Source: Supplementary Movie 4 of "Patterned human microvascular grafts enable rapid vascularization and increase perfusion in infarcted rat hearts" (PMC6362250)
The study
The authors build small vessels in collagen gel by lining moulded microchannels with endothelial cells derived from human embryonic stem cells (RUES2 line). The lining cells send sprouts into the gel. The vessels are tested in culture, and related constructs are implanted on infarcted rat hearts.

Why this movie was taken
It belongs to the tests of how blood interacts with these vessels. Vessels seeded with tdTomato-expressing endothelial cells were cultured for 4 days under gravity-driven flow, then perfused live from the inlet with citrated human whole blood. This is a higher-magnification view of a region where an endothelial sprout lies between two sections of the patterned vessel. The image is a single greyscale panel that appears to be brightfield, so no colour marker is shown. The methods describe wide-field time series taken with no delay between frames at ×10. No clock or scale bar is visible in the supplied frames, and frame interval and scale are not given.

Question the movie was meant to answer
What do red blood cells do in and around the sprout during blood perfusion?

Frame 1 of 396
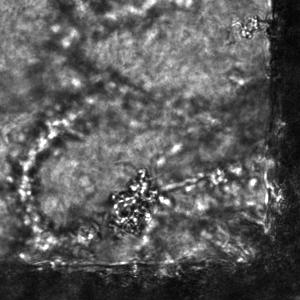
This is a small engineered vessel bed: endothelial cells derived from human embryonic stem cells line channels moulded in collagen, and after four days of flow they have invaded the gel as sprouts. Two sections of the patterned vessel border this corner of gel as dark bands, probably because dense blood already fills them and haemoglobin and packed red cells block transmitted light, although channel depth could contribute.

Within the gel, sprouting cells form a curved, beaded cord on the side away from the vessels, and a thin, straight process runs from a granular cluster toward the nearer vessel wall. That cluster could be rounded endothelial cells, debris or trapped red cells; without a fluorescent marker, one frame cannot decide. The bright, irregular vessel edge probably marks the endothelial lining and cells leaving it.

In such a network, blood follows pressure differences. A sprout with a continuous lumen joining both sections could carry red cells through; a blind sprout would only let them enter and stall, and a solid cord would exclude them. Leaky junctions could instead release cells into the collagen. The perfusion tests which of these holds, with red cells acting as natural tracers. At this moment the anatomy is visible, but neither flow nor an open lumen is yet demonstrated.

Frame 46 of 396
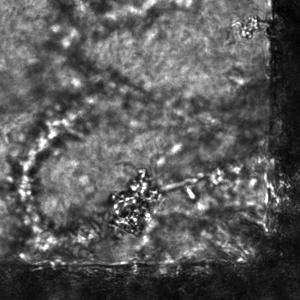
The sprout now behaves like an open conduit: a single small body, most likely a red cell, travels through it away from the nearer vessel and toward the granular cluster. It is first distinct partway along the sprout, so its entry from the vessel is not seen. It then advances fairly steadily just beside the thin process while neighbouring cells stay put, which points to passive carriage by flow rather than endothelial migration. Its rod-like shape at the end is probably overlap with a fixed bright spot, though a disc turning edge-on could add to it.

A red cell could hardly cross intact collagen this smoothly, so it is probably in a lumen, and the process may be one edge of that lumen rather than a lone filament. Another bright body, beside the cluster at the start, slides into its near edge, and the cluster's refractile spots then rearrange, so it was probably an earlier red cell being taken in. On the cluster's far side, a faint, blurred contrast drifts slowly toward the granular patch at the end of the beaded cord. Out-of-focus cells moving on could do this, but none is resolved. Shifting texture inside the vessel fits moving blood, but passage through to the second vessel section is still unproven.

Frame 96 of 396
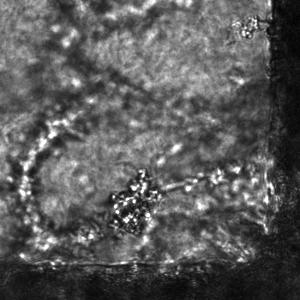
The sprout keeps receiving blood from the vessel and delivering it to the cluster, now one step clearer at each end. The first red cell advances to the cluster's edge, quickening over the last stretch as it would in a narrowing neck, then passes inside. A stationary bright spot remains behind it, so its earlier rod shape was largely overlap with that spot. As it enters, refractile material in the cluster's interior shifts sharply, as if the newcomer pushes through cells already there.

A second bright body, probably another red cell, appears at the vessel wall and moves inward along the sprout. This points to an opening in the endothelial lining at the sprout base. It moves more slowly than the first, perhaps because the mouth is narrow or wider than the channel beyond.

The cluster keeps its outline while its refractile spots rearrange, which favours loosely packed red cells over fixed endothelial cells or debris. No separate cell is seen leaving it. Beyond its far side, though, blurred contrast still creeps away toward the beaded cord, at roughly a quarter of the first cell's pace. A slow out-of-focus exit is therefore a real possibility, alongside a blind pocket or a leak into collagen.

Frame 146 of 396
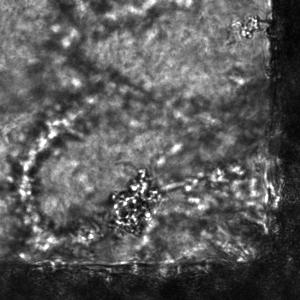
The sprout is now fed repeatedly: bright bodies, most likely red cells, pass inward through the lining one after another. One brightens within the lining, slides inward and resolves into two compact bodies in file, while another creeps along the side of the mouth next to the thin process. Farther in, a separate body leaves the mouth and travels toward the cluster, nearly drawing level with the stationary spot noted earlier. It moves only about a third faster than the pair that has just entered, but two to three times faster than the creeping body. Position across the mouth therefore matters most, as expected of a wide inlet with slow fluid along one side, and speed rises only moderately in the narrower channel.

The travellers pass between the thin process and a faint opposite border, so the process is probably one wall of the lumen.

The cluster stirs early in the interval and then falls almost still while no cell is arriving, which ties its rearrangement to deliveries. Sustained inflow needs a fluid outlet, perhaps an unseen lumen or seepage into collagen. The faint, blurred drift away from the cluster's far side continues and marks a candidate route, but no red cell is resolved leaving.

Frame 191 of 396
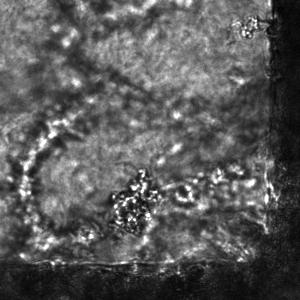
The sprout goes on carrying blood toward the cluster, now including a larger body than before. The red cell approaching the stationary spot passes it, continues at a steady pace to the cluster's edge and is lost there, and the cluster's spots rearrange just as it arrives. Behind it, several small bodies that came through the mouth separately draw together in mid-sprout into a bright-rimmed, dark-centred ring. The ring drifts inward at a similar or slightly slower pace and ends short of the cluster, overlapping the fixed spot. It is about 1.7 times as wide as the single body ahead is long, so a few red cells travelling together fit better than one disc turned face-on. A white cell is possible, since whole blood was perfused.

In the mouth, a fresh entrant slips through the lining early on and merges with a body lying just inside. The pair then barely advances but turns until it lies nearly along the sprout, as shear in a converging inlet could do.

The cluster does not clearly enlarge. The faint drift beyond its far side weakens, and no cell is resolved leaving. In the gel beyond the sprout, a blurred bright body brightens and creeps slowly away from the vessel, perhaps a cell in another plane.

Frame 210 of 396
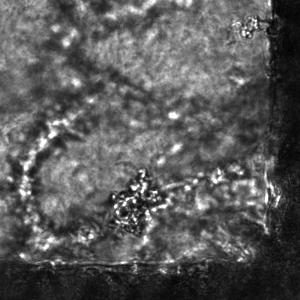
The sprout delivers its larger body to the cluster, and the body changes shape as it docks. The ring drifts inward, opens into a crescent, and by the end is a bright, bent strand against the cluster's near edge. Its departure uncovers the stationary spot again, so part of the earlier ring was overlap with that spot and possibly the adjacent wall.

The remaining change fits flexible red cells, either one turning edge-on and squeezing through a narrow neck or a short train spreading out as it meets packed cells. A white cell is now less likely, since these are stiffer and usually deform more slowly, but it is not excluded.

At the vessel wall another probable red cell appears and creeps into the mouth, while the one ahead barely advances and becomes hard to separate from neighbouring contrast. Entry therefore continues at the slow pace expected of a wide inlet. The cluster gains material at its near edge, yet no cell is seen leaving it toward the second vessel.

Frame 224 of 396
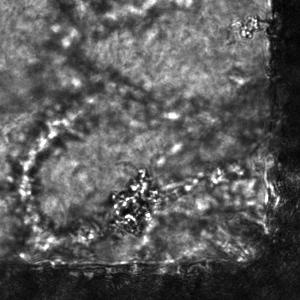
The cluster now takes in the cell or short train that had just docked. The bent strand at its near edge breaks up and is gone early in the interval, and refractile spots inside shift strongly until a bright arc stands out near the cluster's centre. The arc could be the newcomer pushed inward or a resident red cell turning edge-on, and the two cannot be separated. The outline hardly grows, so loosely packed cells probably made room, perhaps in depth.

As the strand clears, a fine string of points sweeps from mid-sprout toward the cluster beside the thin process. Because it moves inward, it is probably the stretched tail of the train rather than the lumen's opposite wall, so delivery is still under way. In the mouth, probable red cells only creep.

In the gel beyond the sprout, a second system begins to stir. A blurred band running from the patterned vessel into the gel, quiet until now, darkens and shifts near the vessel, while the bright body in it lengthens. Blood starting to enter another, out-of-focus sprout would explain this. No exit from the cluster is resolved.

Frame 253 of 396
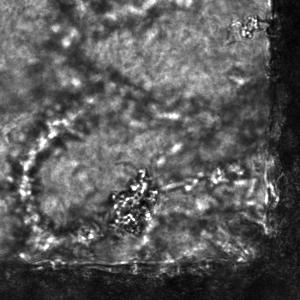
The sprout admits another probable red cell, whose passage through the lining can again be followed. A compact bright body appears at the vessel wall about a third of the way through the interval. It then drifts inward at a slow, fairly even pace, angling slightly toward the thin process, and ends as a short oblique rod, as a disc turning edge-on in shear would look. This strengthens the case for a true opening at the sprout base. A probable red cell ahead also edges inward beside that process, so the mouth behaves as a slow, loosely queued inlet.

The fine line near the cluster disappears into it, as expected of a stretched red cell or the tail of the short train.

Inside the cluster the central arc breaks up and refractile spots fill the darker centre within an unchanged outline. This late stirring coincides with the last of the train arriving, so incoming cells probably push those already packed there. None clearly crosses mid-sprout late in the interval, and no separate cell is seen leaving. The blurred band in the gel stays unsettled, with its darkening now reaching farther from the vessel.

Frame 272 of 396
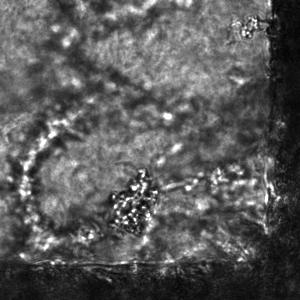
The sprout mouth keeps taking in blood, and its slow queue moves a little farther inward. A compact bright body, probably a red cell, becomes distinct partway into the mouth. It drifts steadily inward and slightly toward the thin process, ending beside the beaded stretch of that wall. Behind it, another rounded body appears just inside the lining around mid-interval and follows at a similar slow pace, becoming faint by the end. The oblique rod left by the previous entrant shortens until it merges with bright spots along the process, probably because that disc turned again, though overlap with fixed material could look the same.

None of these cells reaches the cluster. Its arcs and short strands break up into separate refractile points and then quieten, as packed cells would when no new arrival pushes them.

The larger change is in the second, blurred band. Its far part starts to stir around mid-interval, and in the last few frames the bright body that had crept there for so long abruptly rounds up while its neighbours shift inward, away from the vessel. A slowly filling lumen giving way to flow would look like this. No path from the cluster to the band is resolved.

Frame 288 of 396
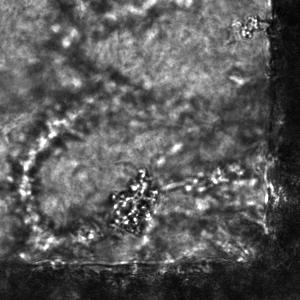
The system's main event is now outside the first sprout: blood appears to break through into a second, out-of-focus lumen. Blurred bright and dark features in the band running from the patterned vessel into the gel surge inward, several times faster than the cells in the first sprout, while gel on both sides stays still. The band near the vessel remains darker than before, which fits absorbing red cells filling it. Focus blur hides its walls and single cells.

The first sprout meanwhile moves its queue from the wide mouth into the narrower channel. A compact bright body, probably the red cell last seen reaching the beaded stretch of wall, slips out from beside those beads and ends just short of the stationary spot. It advances at only about half the pace of earlier mid-sprout travellers, so lumen width alone does not set speed. Inflow has probably weakened, because the packed cluster raises resistance or the driving pressure shifts; the second lumen opening at the same time is suggestive but proves no diversion. A second probable red cell becomes visible behind it and then fades.

The cluster is nearly quiet, with no arrival or resolved exit. Blood still flickers along the vessel lining.

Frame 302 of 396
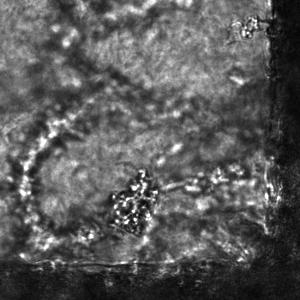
The sprout's flow is slow but not stopped, while the second lumen keeps carrying blood inward. In the first sprout, the compact body that had been just short of the stationary spot creeps up to it at a little under half the earlier mid-sprout pace, and the two then read as one short rod. This is probably overlap, perhaps with the disc tilting, so contact or adhesion cannot be inferred. Behind it, bright bodies in the mouth hold position and none clearly enters, although nearby blood patterns in the vessel keep changing. A slow branch can draw plasma with few cells: in microchannel networks, red cells favour the faster branch and a slow one may receive none (PMC5114676). That could leave a gap in the queue here while fluid still moves, though back-pressure from the packed cluster would also slow entry.

In the blurred band, features continue to shift away from the vessel, slower than in the first surge but still several times faster than the cell in the sprout. This supports a second perfused lumen in another plane rather than seepage. The cluster keeps its outline, with no arrival or resolved exit, and no link between it and the band is visible.

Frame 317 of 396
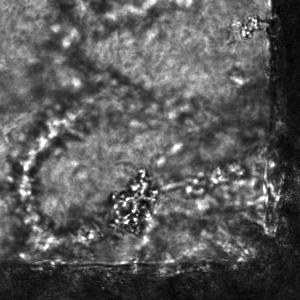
The sprout's flow is still weak, but its queue is closing up: a second probable red cell draws up to the one beside the stationary spot. It appears early as a faint tail between the beaded wall and the short rod, then creeps inward as a bright-edged crescent and ends just behind the spot. Meanwhile the rod shortens into a compact round body. The leading cell has probably turned or come to lie fully over the fixed spot, since none is seen continuing to the cluster. Progress remains slow, at under half the earlier pace; wall drag, low driving pressure or back-pressure from the packed cluster could explain this, and adhesion is possible but unshown.

At the mouth, a bright streak sharpens against the lining, the first sign of a new entrant after a long gap, though no inward course can yet be followed. Patterns along the vessel wall keep changing.

The second lumen pulses again: blurred features in the band move inward briskly, away from the vessel, in successive waves rather than at random. The cluster, by contrast, ends nearly as it began. The two systems therefore carry blood at very different rates, and no connection between the band and the cluster is resolved.

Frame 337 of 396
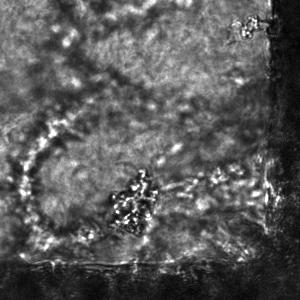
The sprout keeps its queue creeping inward, at its slowest so far and quickening only toward the end. Beside the stationary spot, the trailing crescent slides under the spot's edge instead of stopping behind it. It first resolves into a tight trio of points, then into a short rod lying along the sprout on the cluster side. One or two red cells are probably slipping past and turning edge-on, which argues against firm adhesion or a complete block here. The compact round body fades as this happens, so it was at least partly a red cell. How much fixed material remains is unclear.

At the mouth, the streak on the lining pulls free as a compact, oval body and creeps inward, confirming another probable entry. The body waiting on the vessel side shifts along the lining and is lost early, so it is not clearly the entrant.

The cluster is nearly unchanged and no cell reaches or leaves it. In the second, blurred lumen the inward movement continues and then dies down by the end, but the band stays darker than before the surge, as it would if red cells remain in it. No link to the cluster is seen.

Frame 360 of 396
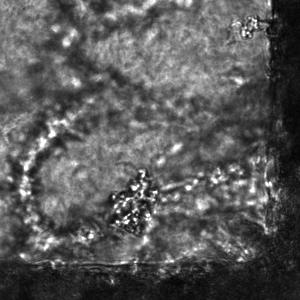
The sprout carries its slowed cells onward toward the cluster, so the crowding beside the stationary spot was a slow passage rather than a firm block. The short rod drifts inward over the whole interval, faster than before though still short of the early pace, and resolves into two rounded points in line, the leading one now close to the cluster's edge. This is probably two red cells in file separating, though one deformed disc showing two bright rims could look similar. A compact spot stays bright beside the thin process as they leave, consistent with fixed material there.

At the mouth, the recent oval entrant creeps only a short way inward, then turns from lying along the sprout to across it. It covers much less ground than the pair ahead, again fitting slow flow in a wide inlet. The streak on the lining dims and shifts slightly inward at the end, perhaps the next entrant.

The second, blurred lumen is almost still for most of the interval and moves inward again only near its end, so its flow comes in pulses. The cluster is essentially unchanged: the pair has not visibly docked, and no cell is seen leaving toward the second vessel.

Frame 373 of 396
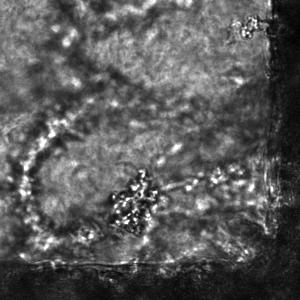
The sprout brings its slow pair to the cluster: the two in-line bodies, probably red cells, drift on until both touch its near edge. The leader slides along that edge and begins to blend with the packed cells, while the trailing one leaves the narrow channel and ends as a small rounded, bright-rimmed form against the cluster. It may be a disc turning face-on as it slows, though overlap with cluster material could look similar. Their arrival again argues against firm adhesion or a lasting plug farther up the sprout.

At the mouth, the entrant that had stood across the sprout shortens into a compact, slightly tilted body and barely advances, as a red cell turning in slow inlet flow would. The streak on the lining behind it fades without a clear entry. Changing patterns along the lining show that blood in the vessel keeps moving.

The second, blurred lumen pulses inward again, away from the vessel, more gently than in its first surge. The cluster's outline and most refractile spots stay as they were, so nothing yet pushes through it. No cell is seen leaving it, and a route to the second vessel remains unproven.

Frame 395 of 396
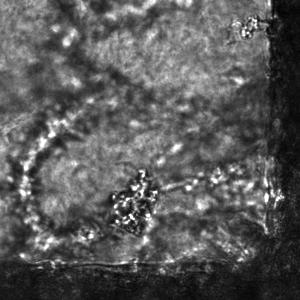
The sprout finishes its last visible delivery while cells gather at its entrance. The small rounded form docked at the cluster's near edge disappears inside, and spots throughout the cluster shift at that moment to leave a darker centre. After a long quiet spell without arrivals, this renewed stirring again suggests that each newcomer jostles loosely packed cells, while the outline does not grow.

At the mouth, the two probable red cells barely advance, more slowly than entrants early in the movie. Behind them, two compact bodies brighten and persist at the lining, probably red cells slowed at the opening, perhaps by back-pressure from the filled sprout, although adhesion or a change in focus could contribute. None is seen crossing inward. A bright group on the vessel side appears only at the very end, too briefly to tell waiting cells from passing blood.

Overall, the movie supports a perfusable lumen that draws in red cells slowly and intermittently and gathers them in a distal cluster, and a second, out-of-focus lumen that starts to carry blood late. Faint drift beyond the cluster early on hints at an onward route, but no red cell is seen reaching the second vessel, so a through-connection remains unproven, as does a leak into collagen.

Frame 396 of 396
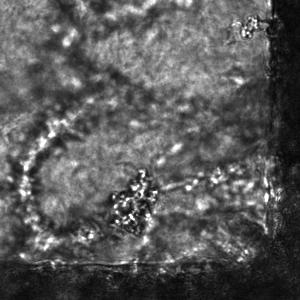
The sprout does not visibly change over this single frame step: the cluster, the two probable red cells in the mouth and the two compact bodies on the lining all hold their places, as expected for slow inlet flow sampled this briefly.

The vessel beside it is the faster compartment. The bright group just outside the lining breaks into fainter fragments within one frame, and texture elsewhere along the wall also changes, which fits blood streaming past the opening. That group was therefore probably passing blood, and only the two bodies on the lining are candidates for waiting cells.

The contrast suggests that the vessel carries most of the flow while the sprout receives a slow side stream, probably because its far end has high resistance. No exit from the cluster is seen, so through-flow remains unproven.

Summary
Human stem-cell-derived endothelial cells line the moulded channel and have sprouted into the collagen. One sprout opens from the nearer vessel through a wide mouth, narrows beside a thin wall-like process, and ends at a granular cluster, probably loosely packed red cells. A second, out-of-focus band runs from the same vessel into the gel. No clock is shown, so times are frame numbers.

By frame 46, a probable red cell travels along the first sprout, and it enters the cluster by about frame 85. From about frames 60 to 160, cells enter one after another through the lining; several draw together into a ring or short train that docks near frame 210, its tail arriving by about 248. The cluster stirs with each arrival and is quiet between them, while its outline barely changes. Entry then lapses from about 260 to 300, and cells already in mid-sprout slow to about half their earlier pace or less, without stopping. They quicken after about 330 and are delivered near 385, while cells wait at the mouth.

The second band is quiet at first, starts to darken and shift near the vessel from about frame 200, and surges inward at about frame 272. Pulses continue afterwards, so blood probably fills another sprout. Blood keeps moving in the vessel throughout. Pressure probably drives a slow side stream through the first sprout against high distal resistance.

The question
The movie answers partly. Probable red cells enter the sprout from the patterned vessel, move inward singly or in short files, slow at times, and join a distal cluster where each arrival jostles those present. Entry through the lining is clearest in frames 100–132 and 224–253, mid-sprout transit in frames 1–85 and 120–210, and slowed transit in frames 272–385. This supports an open, perfusable lumen.

The authors' legend describes this sprout as bridging two vessel sections. The movie does not show a red cell completing that route. Up to about frame 175, a faint blurred contrast drifts slowly from the cluster's far side toward the beaded cord, which could be out-of-focus cells moving on, but it is lost within a short distance. A blind pocket, a leak into collagen and an out-of-focus exit all remain possible. Cell identity rests on shape and movement, without a marker.

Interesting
1. The cluster receives several cells without visibly enlarging. It may pack them in depth or pass them on slowly along the faint route seen early. I am fairly sure of the stable outline and of the stirring at each arrival, but unsure where cells go. Confocal stacks of labelled red cells in tdTomato vessels, plus a plasma dextran tracer, would separate pocket, leak and exit.

2. Sprout flow slows by half or more and cell entry lapses while the vessel still appears perfused. Packed cells could raise resistance, pressure could fluctuate, or a slow branch could draw mostly plasma, as in microchannel networks where red cells favour the faster branch (PMC5114676). I am fairly sure of the slowing, not of its cause. Tracking cells in both compartments while varying inlet pressure and haematocrit would test this; platelet and adhesion markers would check for sticking.

3. A second lumen seems to open to blood during the movie (compare frames 191, 272 and 337), several times faster than the first sprout. The inward direction and lasting darkening near the vessel make random seepage unlikely. I am fairly confident of flow in this band, but not of its walls, its outlet or any effect on the first sprout. Fast volumetric imaging of labelled blood and endothelium would show whether the two sprouts share an outlet.

